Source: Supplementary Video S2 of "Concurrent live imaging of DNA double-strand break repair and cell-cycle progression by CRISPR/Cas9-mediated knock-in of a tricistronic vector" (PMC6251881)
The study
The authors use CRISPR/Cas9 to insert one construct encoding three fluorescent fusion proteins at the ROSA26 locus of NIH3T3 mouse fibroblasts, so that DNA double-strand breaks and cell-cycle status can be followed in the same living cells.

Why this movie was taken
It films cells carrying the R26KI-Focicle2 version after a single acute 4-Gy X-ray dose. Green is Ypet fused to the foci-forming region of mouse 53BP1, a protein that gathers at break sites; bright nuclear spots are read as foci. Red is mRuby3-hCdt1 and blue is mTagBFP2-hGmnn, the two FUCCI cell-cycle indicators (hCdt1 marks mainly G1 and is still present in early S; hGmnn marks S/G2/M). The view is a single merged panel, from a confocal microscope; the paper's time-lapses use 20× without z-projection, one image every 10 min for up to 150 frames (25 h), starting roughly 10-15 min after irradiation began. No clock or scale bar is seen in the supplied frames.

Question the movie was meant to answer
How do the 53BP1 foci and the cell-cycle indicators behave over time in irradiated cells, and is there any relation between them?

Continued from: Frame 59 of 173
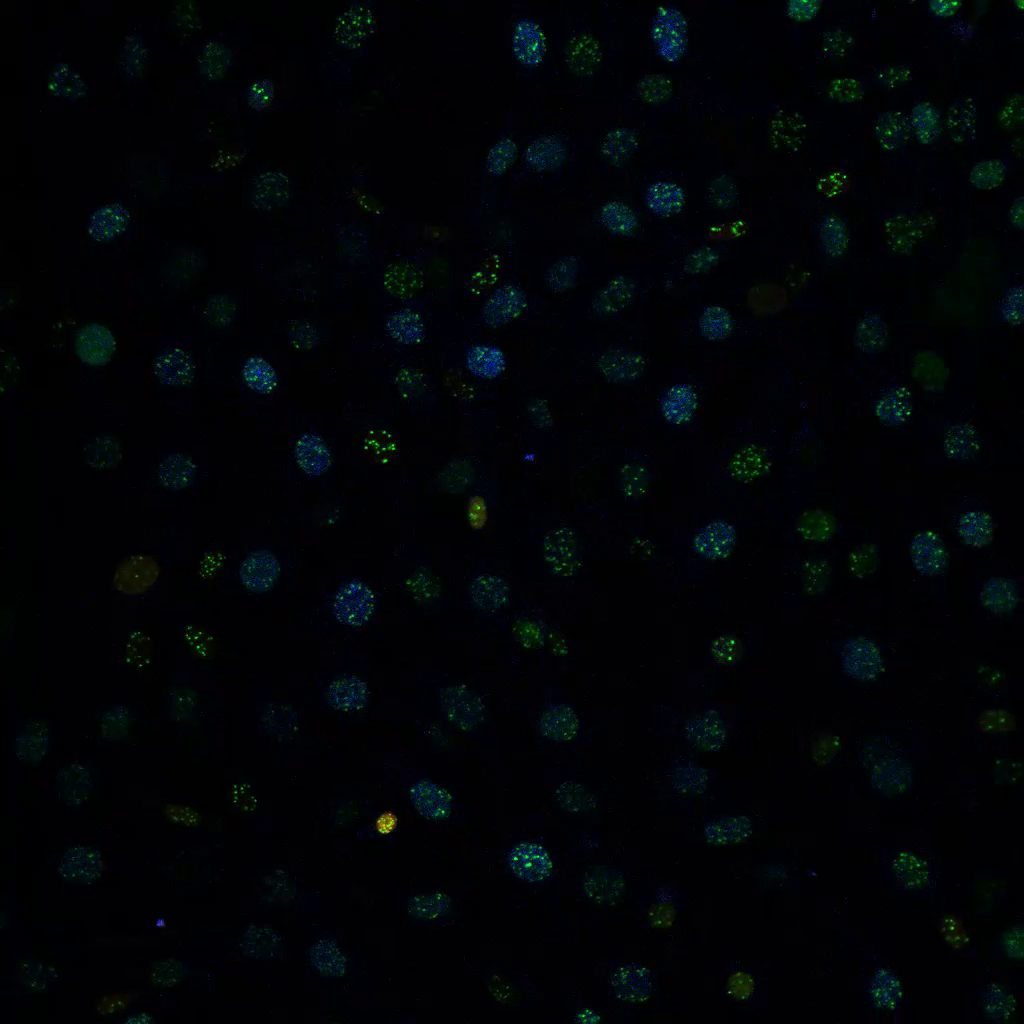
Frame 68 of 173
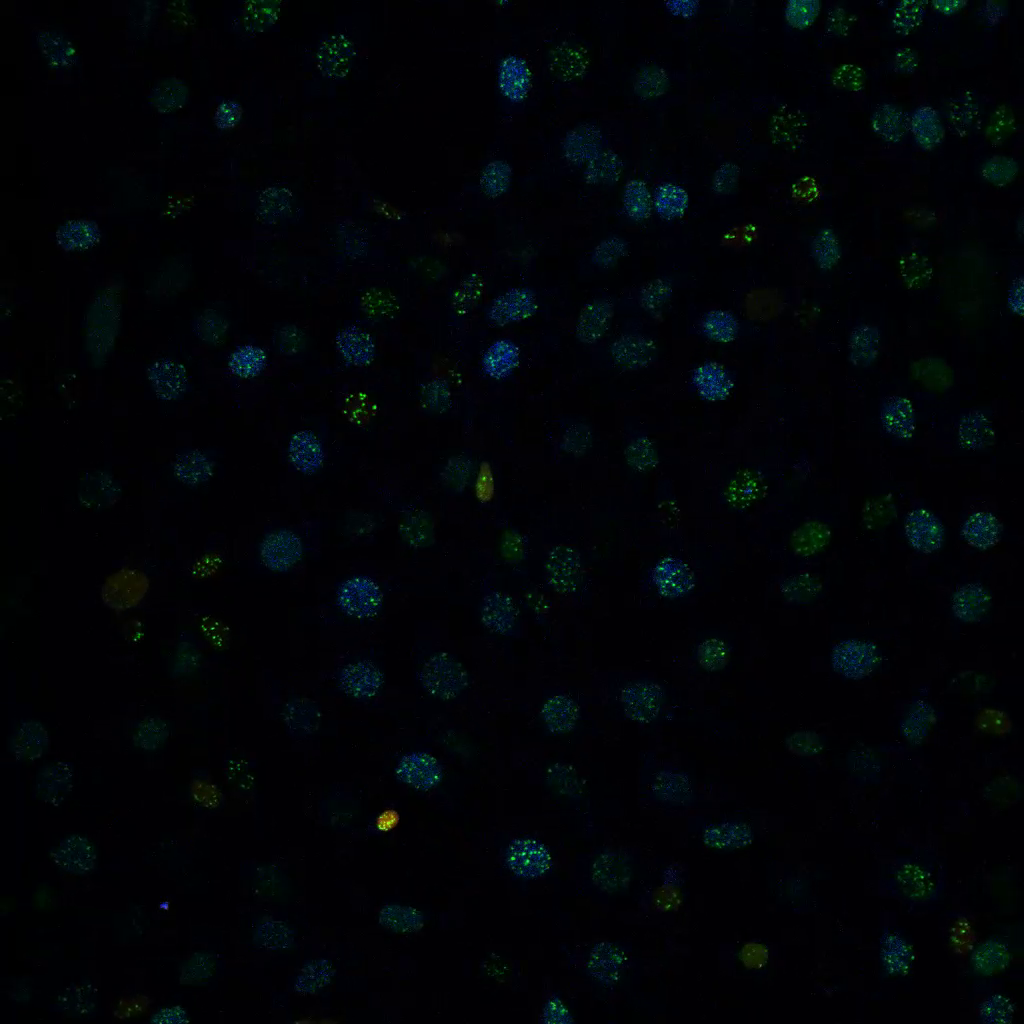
At roughly 9.5 h after irradiation, the first cells appear to be escaping the G2 delay. A round, smooth nucleus near the left edge, with diffuse 53BP1, some hGmnn and no clear foci, holds steady and then abruptly gives way to a dimmer signal filling a long, fibroblast-shaped outline. Its nuclear proteins have probably spilled into the cytoplasm as the envelope broke down at mitotic entry; nuclear rupture or early death could look similar. I see no rounding or daughters of this cell yet. In the lower left corner, however, two small, smooth, hGmnn-poor nuclei emerge side by side from a faint haze, probably the daughters of another division. The hGmnn-rich nuclei that keep many foci do not follow, which fits a checkpoint held on by persistent breaks.

Elsewhere, some cells move toward S phase as their breaks resolve. Two low-hGmnn nuclei either side of the elongated hCdt1-positive cell gradually gain hGmnn while their foci dim into a diffuse pool. A hCdt1-positive cell at lower right becomes nearly smooth, so some G1 cells are clearing breaks. The coarse-focus cell left of centre retains its foci.

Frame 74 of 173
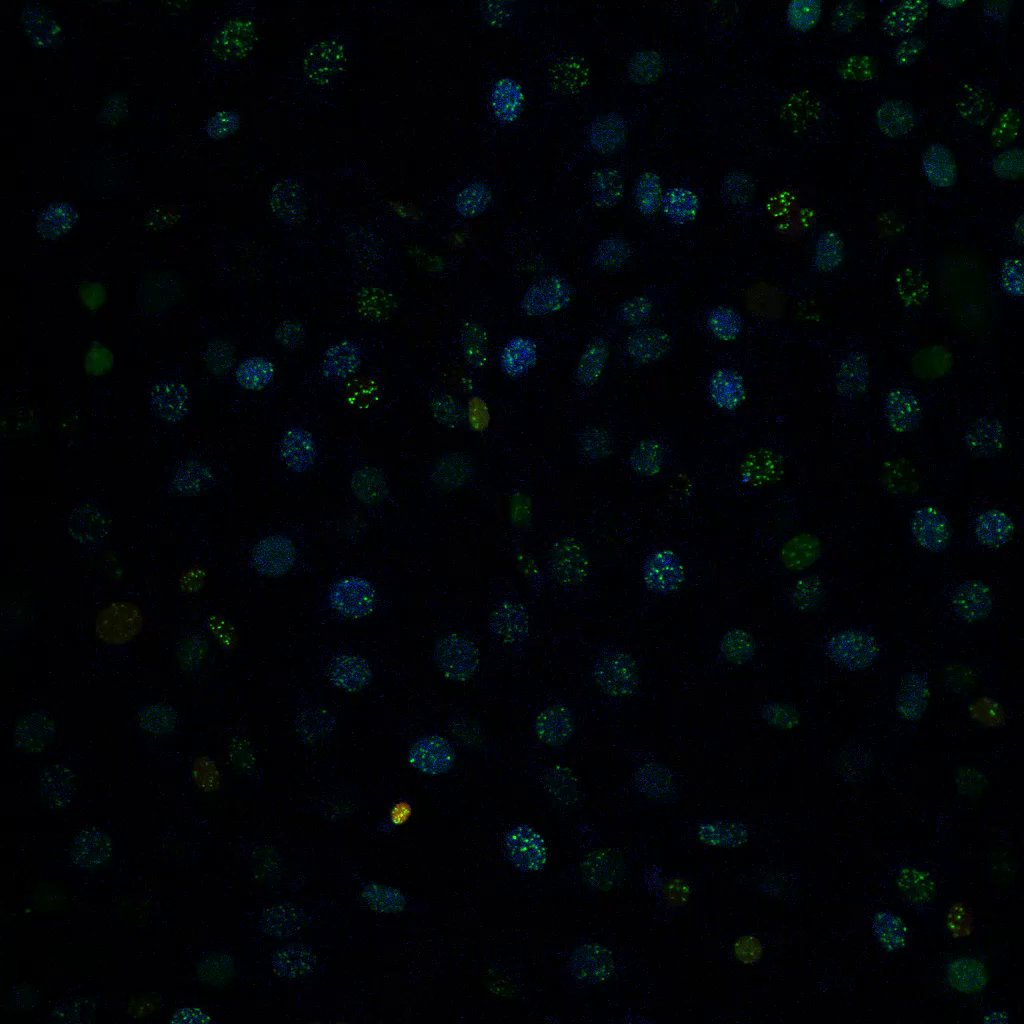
The cell near the left edge has completed mitosis, about 10.4 h after irradiation. Its dim, spread-out signal gives way within roughly half an hour to two small, separate daughter nuclei, which resolves the earlier doubt in favour of mitotic entry over rupture or death. Both daughters have re-imported 53BP1 but show little hGmnn, as expected once APC/C destroys it at mitotic exit; hCdt1 is not yet obvious. Their 53BP1 is bright but smooth, so this cell probably passed the G2 checkpoint with few remaining breaks, though fresh G1 nuclei may still form foci later. One of the small nuclei in the lower left corner now has a bright 53BP1 spot at its rim, so not every division out of this delay was clean.

The hGmnn-rich nuclei that keep many foci remain undivided, so the delay is lifting cell by cell, plausibly according to residual damage. Near the upper right, two coarse-focus cells migrate into contact, neither dividing nor losing foci. They carry weak hCdt1, which supports persistent breaks in presumed G1 cells.

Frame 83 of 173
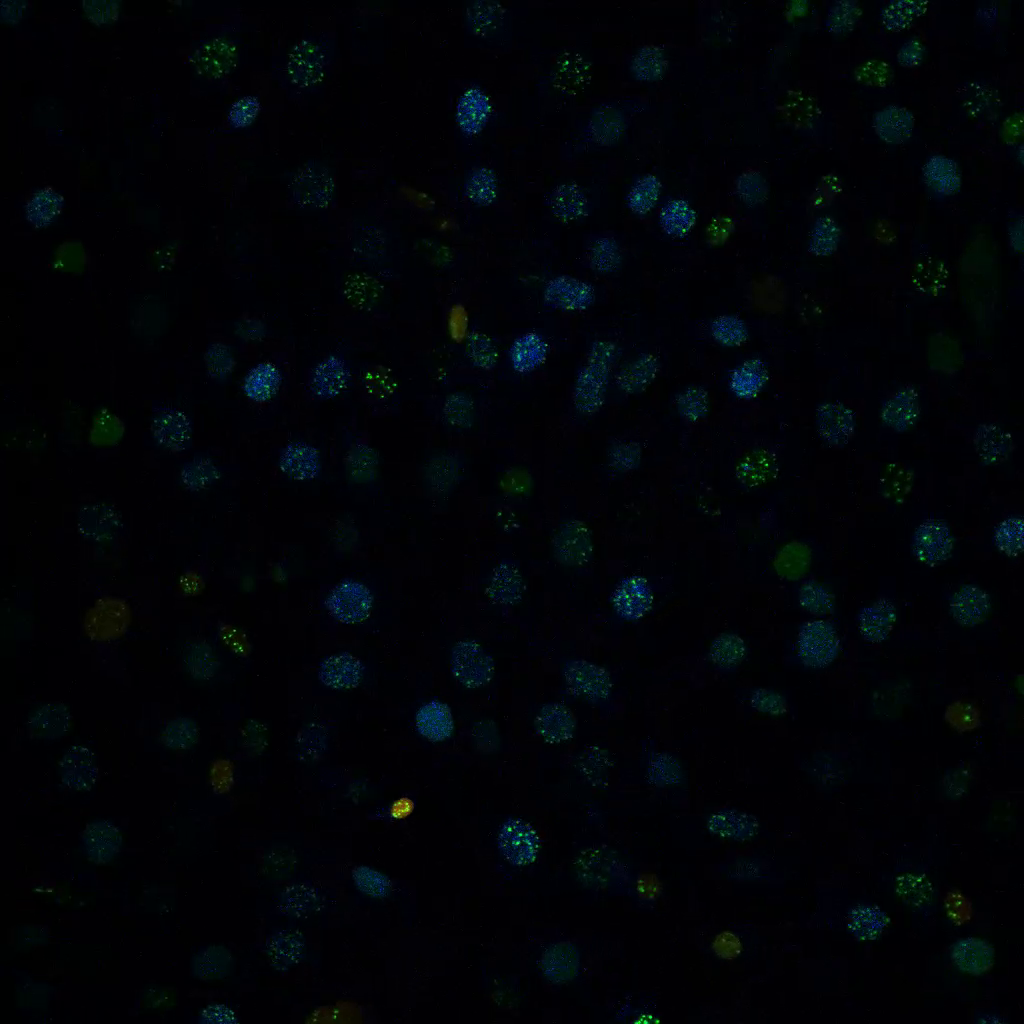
About 11.7 h after irradiation, more cells are leaving the G2 delay, and those that leave have largely cleared their 53BP1 foci. The large, smooth hGmnn-positive nucleus left of centre disperses abruptly, and about half an hour later two small, faint nuclei with little hGmnn lie near its place, so it has probably divided. A similarly smooth nucleus at the top edge also disperses and gives way to a small, 53BP1-bright one, probably a daughter, though its sister is not clear. Toward the right edge, a smooth 53BP1-rich nucleus with almost no hGmnn disperses as well, so weak hGmnn does not exclude mitotic entry; reporter level probably varies between cells.

The hGmnn-rich nucleus at lower centre gradually loses its foci into a diffuse pool while keeping hGmnn, perhaps approaching checkpoint recovery; a focal shift could contribute. Nearby hGmnn-rich nuclei with many foci stay undivided.

The left-edge pair of daughters have moved apart, and each now carries a bright 53BP1 spot or two, while the lower left corner nucleus trails a bright streak. The mother's smooth 53BP1 therefore did not guarantee intact DNA. In other cells, G1 53BP1 bodies form in daughters around damage inherited from the mother (PMC5751214), a likely explanation here.

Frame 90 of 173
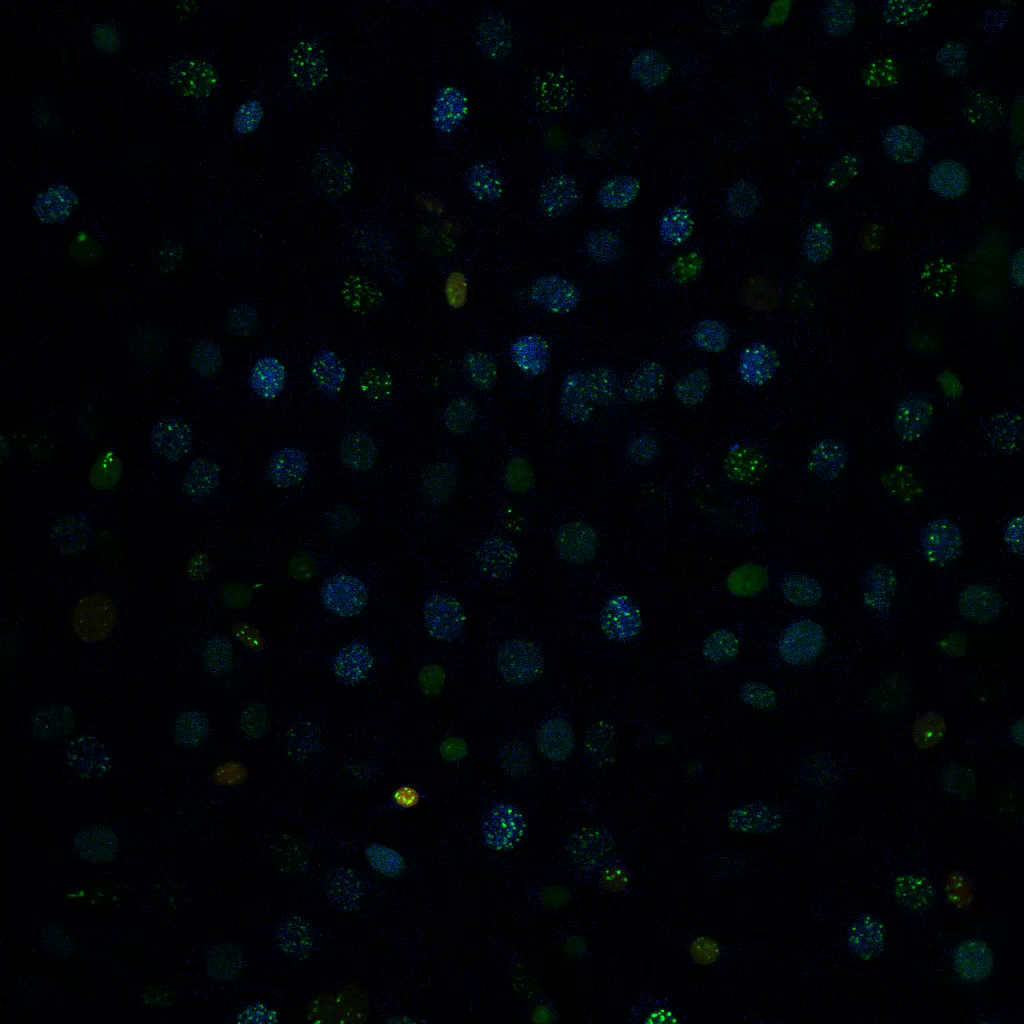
The population is recovering from the G2 checkpoint, and the smooth hGmnn-rich cell at lower centre now does what its fading foci suggested. At about 12.5 h, its nuclear signal abruptly fills a spindle-shaped cell body, and within roughly half an hour two small 53BP1-positive nuclei appear and move apart. They show almost no hGmnn, consistent with APC/C destroying it at mitotic exit. A smooth nucleus near the bottom edge also disperses and is replaced by a small hGmnn-poor pair, probably another division. The 53BP1-rich, hGmnn-poor cell toward the right edge, which had just dispersed, likewise gives two small bright nuclei. It was therefore in mitosis, and in this line scarce hGmnn is weak evidence for G1.

More cells may follow: several hGmnn-bearing nuclei around lower centre gradually lose foci into a diffuse pool, probably through repair, although focal drift may contribute. The hGmnn-rich cells with large foci remain undivided, strengthening the link between persistent breaks and delay.

The left-edge daughters keep their bright spots, and one low-hGmnn daughter of the later left-hand division now also has one, supporting inherited damage.

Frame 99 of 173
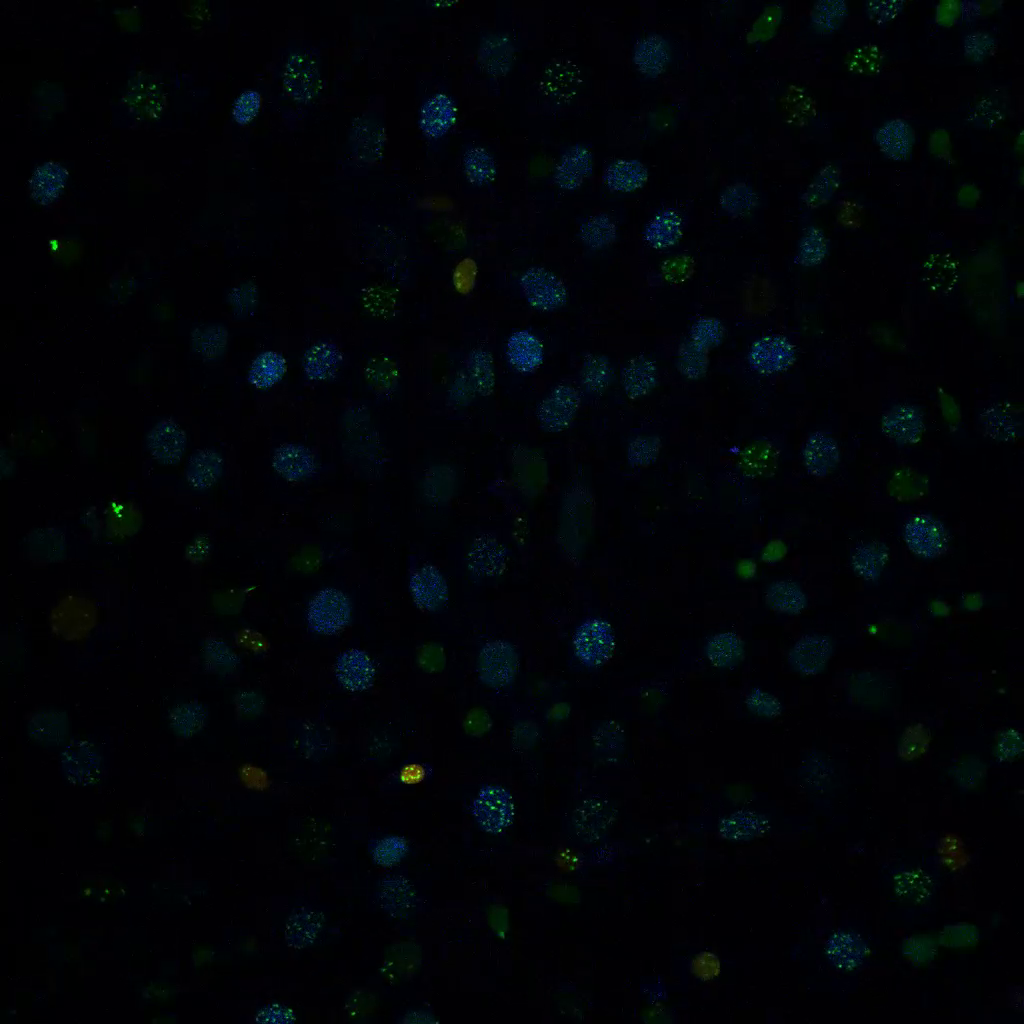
Recovery from the G2 checkpoint has become a wave. Over about 1.2 h, to roughly 14 h, several nuclei with largely diffuse 53BP1 disperse into the cell body and give way to small, hGmnn-poor pairs. These include the 53BP1-rich cell right of centre, itself poor in hGmnn beforehand, two cells nearer the right edge and probably one at lower centre. The smooth cell at lower right first becomes compact, then forms two dim bodies, probably late in division. Others, including one just right of centre, have only just dispersed.

The hGmnn-rich nuclei with large foci stay undivided, as a break-maintained checkpoint predicts. Just left of them, another hGmnn-rich nucleus loses foci and may follow.

The left-edge daughters' 53BP1 spots intensify and now sit at or beyond the nuclear edge, so my inherited-damage-body reading needs tempering: some may be micronuclei or trailing chromatin. In other irradiated cells, broken fragments missegregate this way, suggesting that diffuse 53BP1 before division does not ensure complete repair.

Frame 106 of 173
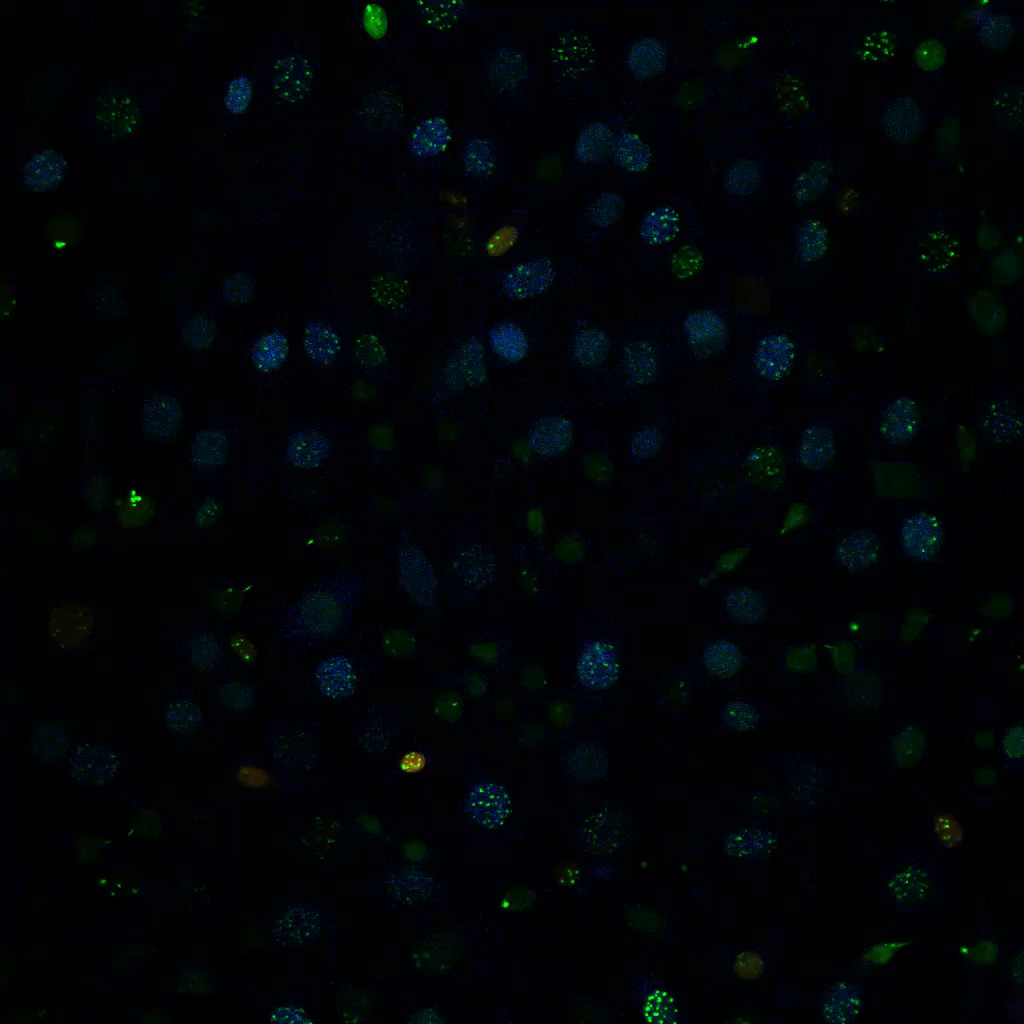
The wave of G2 recovery continues to about 15 h, and again nearly smooth hGmnn-rich nuclei divide. Several cells that had dispersed around the centre now yield small, hGmnn-poor pairs, and the smooth nucleus at lower centre-left also disperses and leaves a probable pair. Two neighbours left of centre enter mitosis almost together in the last interval. In one, hGmnn spreads through the cell body while 53BP1 still marks the nucleus, perhaps because 53BP1 remains chromatin-associated as the envelope fails.

Division is exposing incomplete repair. Of two hGmnn-poor nuclei at left, probably sisters, one already had a bright 53BP1 streak and the other now develops one, the two pointing toward each other. The separating pair at lower right shows a tapered tail facing its sister's bright spot. This shifts my earlier reading toward stretched or broken chromatin bridges, plausibly from misjoined breaks, although micronuclei remain possible elsewhere.

The hGmnn-rich cells with large foci still do not divide.

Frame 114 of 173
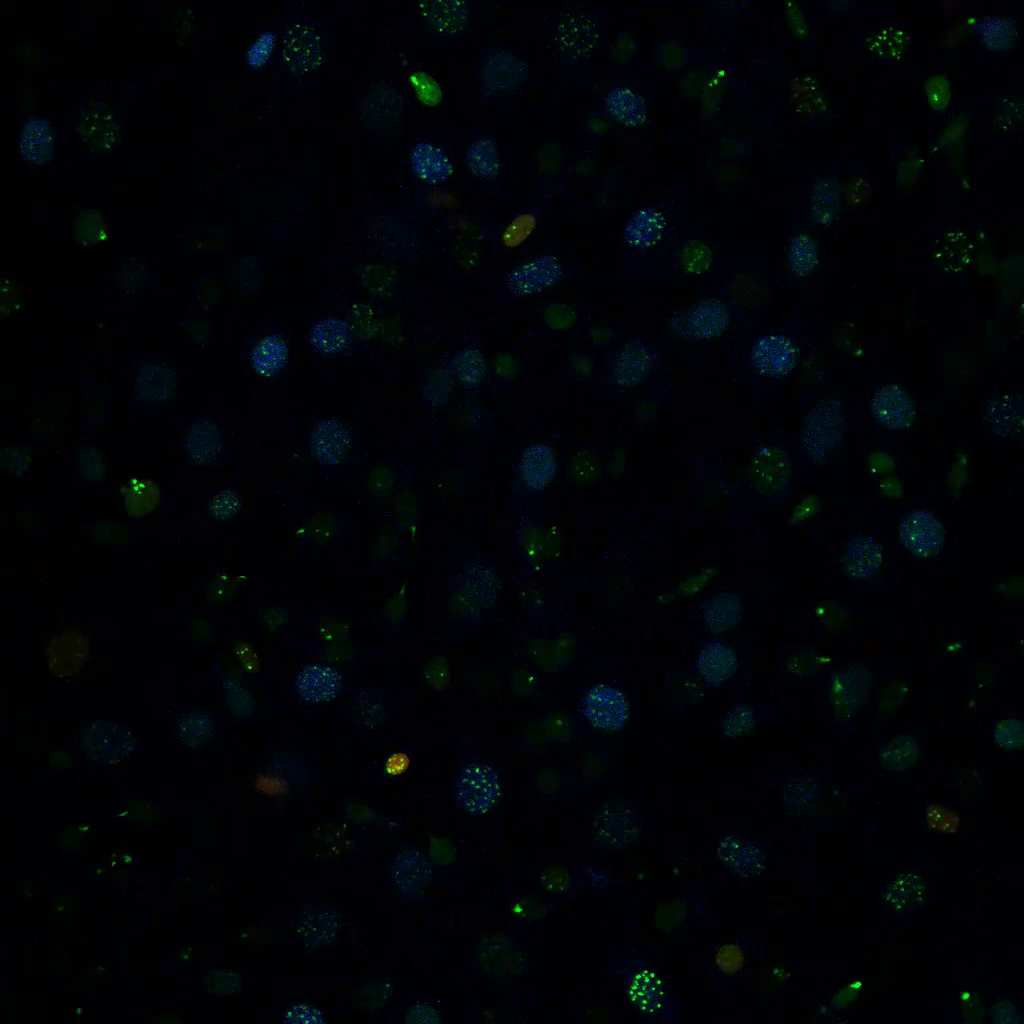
The G2-delayed population keeps dividing at about 16 h, and the daughters are revealing DNA damage the checkpoint missed. The two neighbours left of centre finish what they began: the spindle-shaped cell gives two smooth, hGmnn-poor nuclei, which within about an hour develop 53BP1-bright tips or tails pointing toward each other. That sequence strengthens the bridge reading; fused or incompletely separated chromosomes probably pull the chromatin out as the sisters part. The other cell leaves a fainter, probable pair. A pair right of centre and another toward the right edge now also carry bright spots, as expected if 53BP1 binds again once mitotic inhibition of its recruitment ends. The lower of the left-edge daughters has meanwhile gained clear hCdt1 with little hGmnn, placing it in G1 with its bright spots.

More cells may follow. Several hGmnn-rich nuclei, including the large one at lower centre and one near the right edge, now hold finer or fewer foci, probably through repair, though focus could contribute. One right of centre has just dispersed. The coarsest-focus cells, at lower centre and the bottom edge, remain undivided.

